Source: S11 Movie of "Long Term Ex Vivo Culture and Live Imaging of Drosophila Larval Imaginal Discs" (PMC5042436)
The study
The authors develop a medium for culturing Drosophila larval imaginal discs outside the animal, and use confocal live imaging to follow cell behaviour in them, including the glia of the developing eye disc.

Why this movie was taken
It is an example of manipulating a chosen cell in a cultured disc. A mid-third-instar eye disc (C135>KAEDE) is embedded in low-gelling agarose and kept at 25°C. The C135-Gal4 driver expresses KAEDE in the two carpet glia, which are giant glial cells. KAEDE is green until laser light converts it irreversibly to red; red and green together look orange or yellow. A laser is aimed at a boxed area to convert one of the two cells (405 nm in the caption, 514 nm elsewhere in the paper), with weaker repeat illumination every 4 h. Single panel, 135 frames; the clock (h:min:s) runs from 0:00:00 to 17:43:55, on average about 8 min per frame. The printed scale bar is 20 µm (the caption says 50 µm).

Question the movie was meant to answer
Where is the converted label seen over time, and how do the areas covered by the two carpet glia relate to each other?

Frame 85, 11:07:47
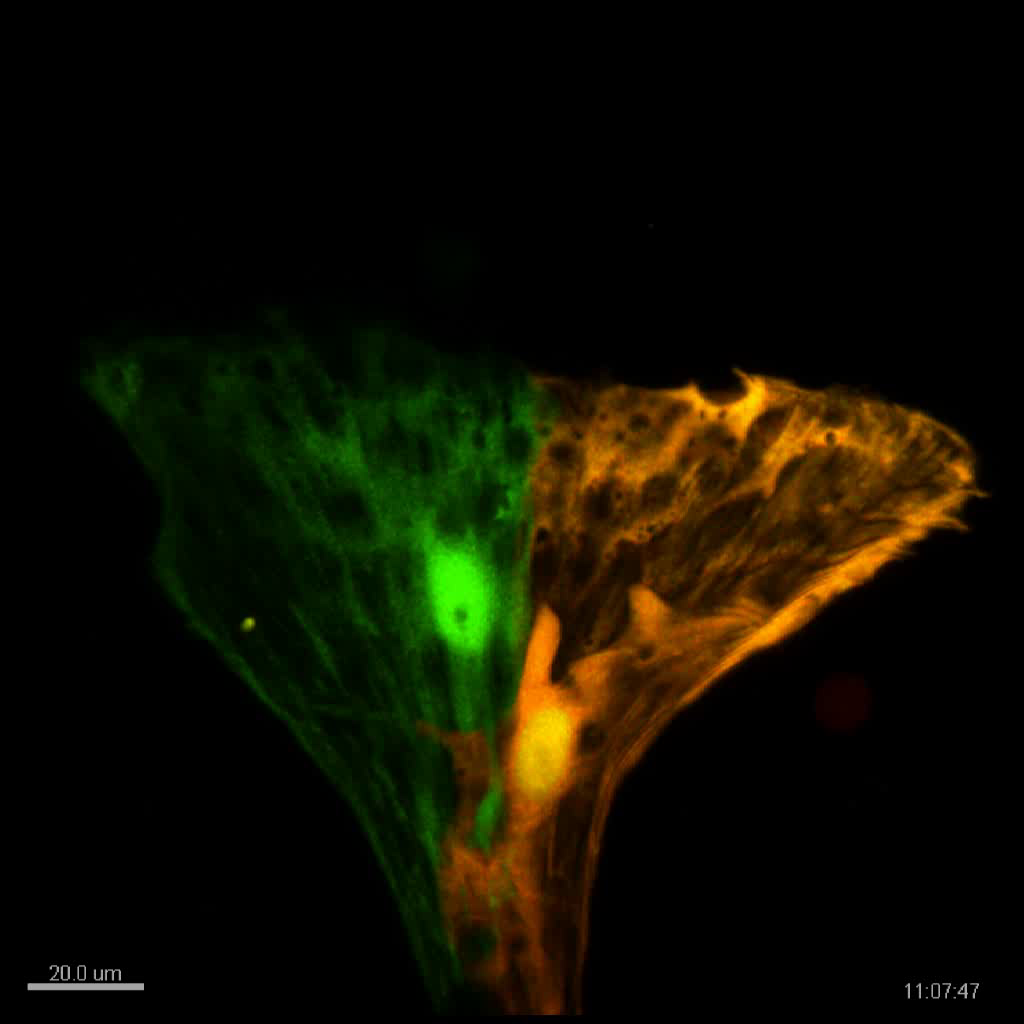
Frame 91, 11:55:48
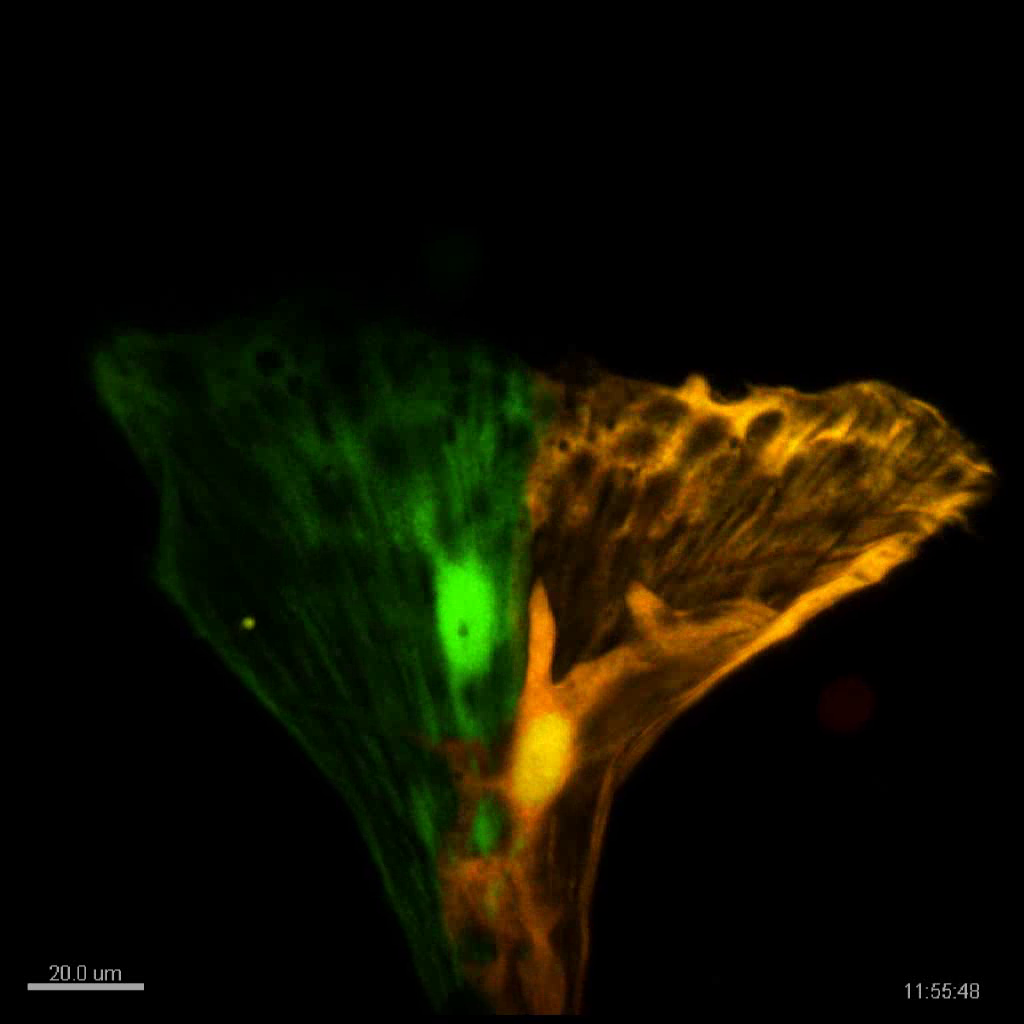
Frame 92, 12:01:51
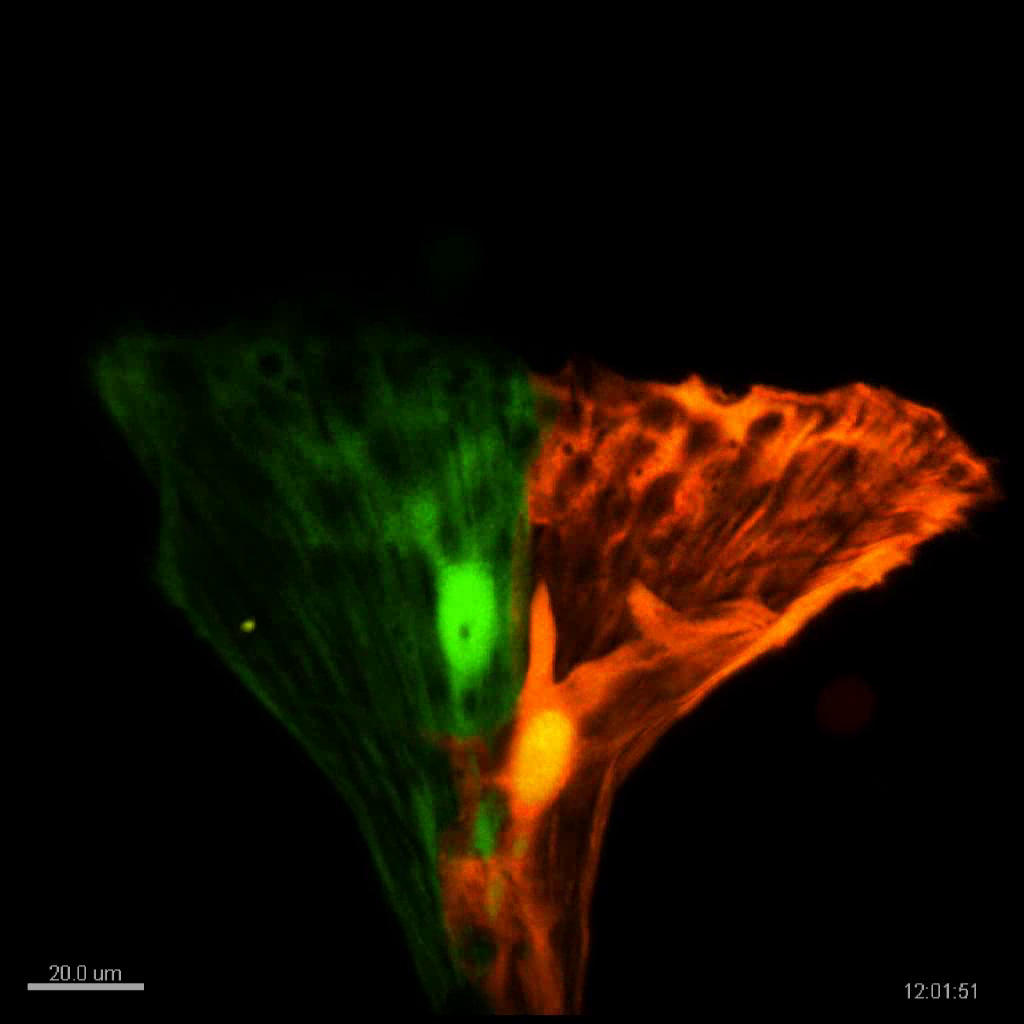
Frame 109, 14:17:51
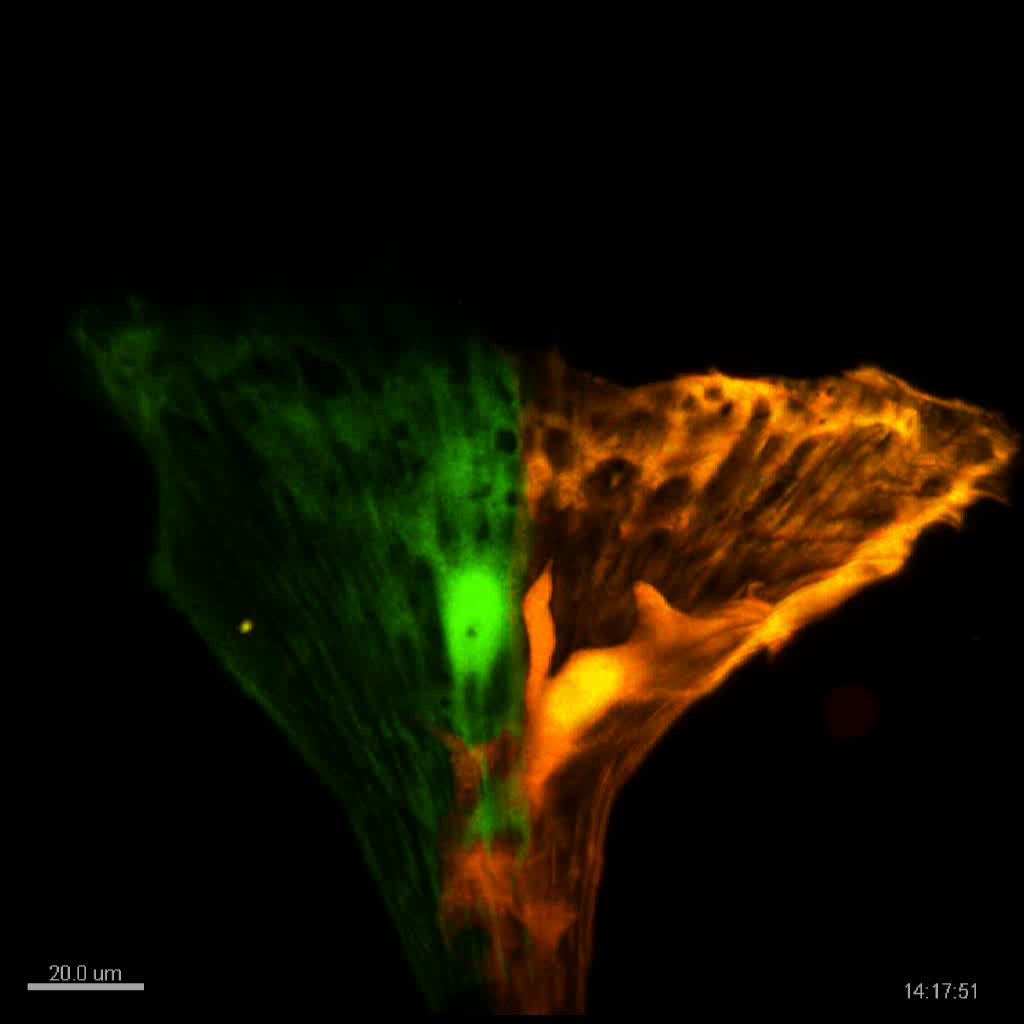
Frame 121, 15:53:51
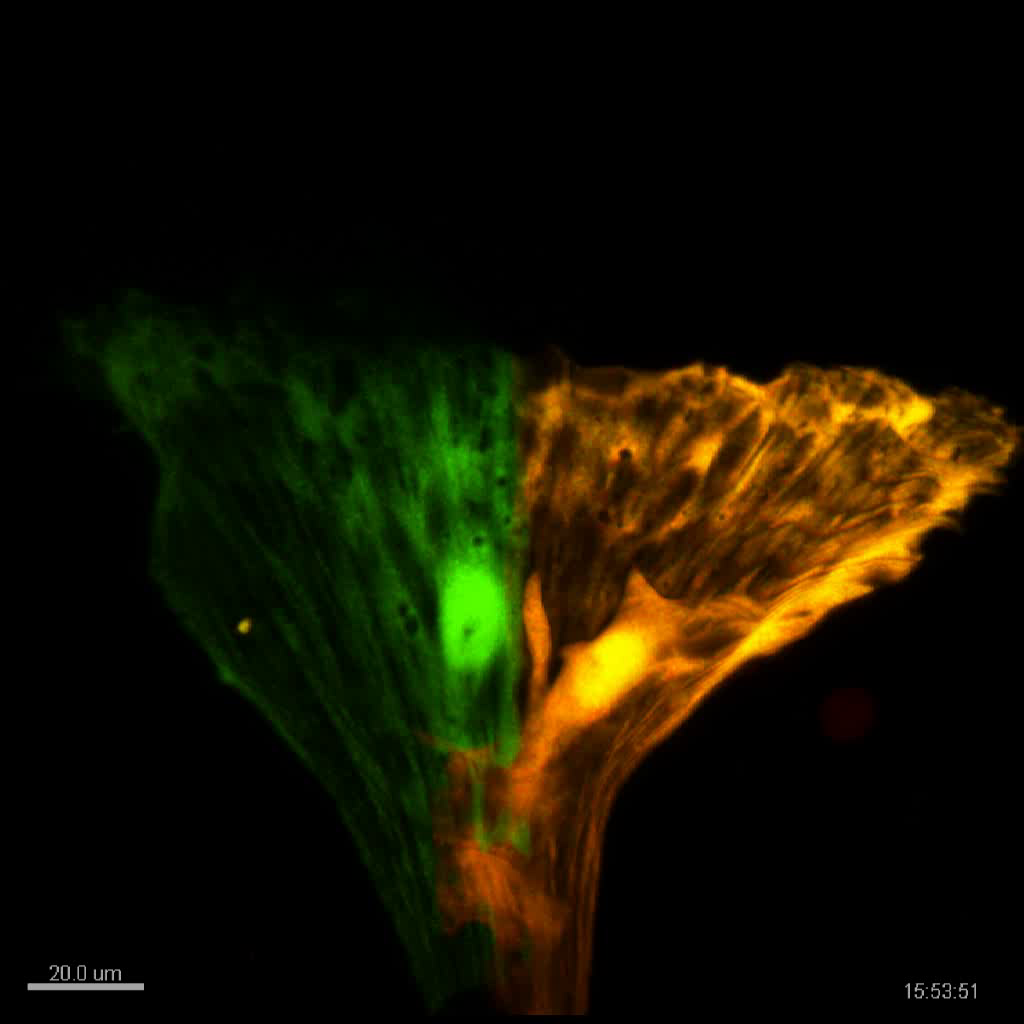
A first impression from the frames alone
One cell's cytoplasm appears to hold two different KAEDE ratios. The notes treat the converted cell as one well-mixed cytoplasm because each dose reaches every part within minutes. Between doses, however, the main sheet drifts strongly toward mixed signal (about 10:35-11:55 and 14:40-15:53), while the stalk-side lobe and nearby strands stay visibly more converted. If real, protein made near the nucleus reaches this lobe slowly, so narrow necks or a dense cytoskeleton may compartmentalise the giant cell. Because a dose could convert the lobe directly, fast arrival there does not prove fast diffusion. The alternatives are depth-dependent loss of the unconverted emission, overlap with other tissue, or the lobe being a separate cell.

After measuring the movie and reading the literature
Redder stalk is not a slow compartment
The stalk end of one labelled giant glial cell looks redder than its front sheet between laser doses, but in this one movie colour reaches it within one frame and settles in about 12 minutes, so the lasting difference is probably an imaging effect and not slow exchange.

First, what is missing: there are no z-stacks, no lobe-only conversion and no bleaching across the neck, so the cause of the lasting colour difference cannot be proved. All counts are from one cell in one movie with five laser doses.

The two carpet glia are giant sheets, and one was turned from green to red KAEDE on its front right side. The first reader saw its stalk end stay redder as new green accumulated, and suggested a slow compartment in the cytoplasm.

Seen: the difference is real on screen but smaller and smoother than described. Stalk strands show 0.69-0.76 of the sheet's green/red, or 0.76-0.80 at matched red; the named lobe, overlapped by neighbour green, shows 0.85-0.90. It is a gradient, present before 4 of 4 boosters.

Slow exchange fits poorly. The first box leaves out the stalk. One frame later stalk green had fallen from 34 to 9 and red risen from 3 to 66, while the adjoining neighbour edge kept its green, 70 to 68, and the cell's own nucleus kept 87%. At the boosters green/red dropped beyond noise in 8 of 8 stalk traces; green loss and red gain each exceeded noise in 6 of 8, the exceptions both at frame 32. The stalk/sheet ratio then settled with a 12 min time constant, 9-15 min singly. A lag alone would need 1.4-2.5 h.

Untested: why a residual of about 20% stays. An imaging bias is favoured. Before conversion, with nuclei excluded, the right stalk already has 10-34% more red bleed per green than the sheets in 4 of 4 brightness bins, the left clearly in 3 of 4. But these reds are very faint, and simple depth loss looks weak for a stack this thin: the opened comparison paper reports about 100% bias only near 400 um. A bound or locally made pool remains possible.

Against my reading: fits with no imaging factor are only modestly worse, the deficit is partly additive, settling in the first interval took nearer an hour, and booster boxes are unpublished.

The nucleus stays greener for hours (0.80 against 0.044, then 0.58 against 0.27), opposite to the stalk.

The paper reports near-instant spread and plots single traces, with no regions. What is new is a settling time, not a compartment. Low interest.

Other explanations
A. Slow cytoplasmic compartment: about 10%. For: fits with no imaging factor give tau 2.2-2.8 h, RMS 0.016-0.019 against 0.012 for the free fit, only modestly worse; partly additive deficit; slower settling in interval 1; the frame-32 booster gives weak single-channel steps; booster boxes are unpublished, so the stalk could have been hit directly at boosters. Against: points 1-4 of the best explanation.

B. Fast mixing plus a bound, locally made or unevenly degraded pool: about 15%. Not excluded by any test here; it would give a steady gradient like the one seen. Against: no direct evidence, and frame 1 shows a same-direction bias before conversion.

C. Lobe is a separate cell or overlap: about 5%. Overlap exists but adds green, the wrong direction; red arrives in step with the sheet.

D. Dimness/offset: contributes about a fifth to a third, not all.

E. Reversible green bleaching in the sheet: may contribute to the 12 min transient; it would not put red into the stalk.

Nucleus as a slow pool, opposite in sign: G/R 0.80 vs 0.044 in the sheet at frame 2, 0.58 vs 0.27 at 4 h; 1 nucleus, overlap with cytoplasm in projection not removed.

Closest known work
Nearest opened: PMC5042436 (same movie): rapid whole-cell spread and slow green recovery. Left as new: only numbers, namely about 12 min settling after boosters and a residual gradient.
PMC13540261 (opened, passages): green is scattered and absorbed more than red, so red/green rises with depth; same artefact class, but two-photon in brain and much deeper.
PMC6449730 (opened, passages): carpet glia are large, flat and thin; same driver; no photoconversion in those passages.
PMC6195611 (opened, passages): related protein modelled on the Kaede tetramer; bears only on the nucleus.
PMC7595039, PMC4585026 (abstracts only): carpet glia covering half the disc; Dendra2 diffusion through spine necks.

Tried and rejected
Exchange-model fit as sole judge: not decisive. Additive versus proportional deficit: mixed. Lobe average: contaminated by neighbour green. Fixed upper-stalk box in interval 1: nuclear haze; redone with the nucleus excluded. Frame-1 bleed with nuclei included: redone without. Nuclear control at booster 122 and nuclear ratios after frame 75: saturated. Earlier statement that nuclear G at frame 122 fell because the nucleus moved forward: withdrawn. Kaede nuclear-shuttling search: nothing relevant.

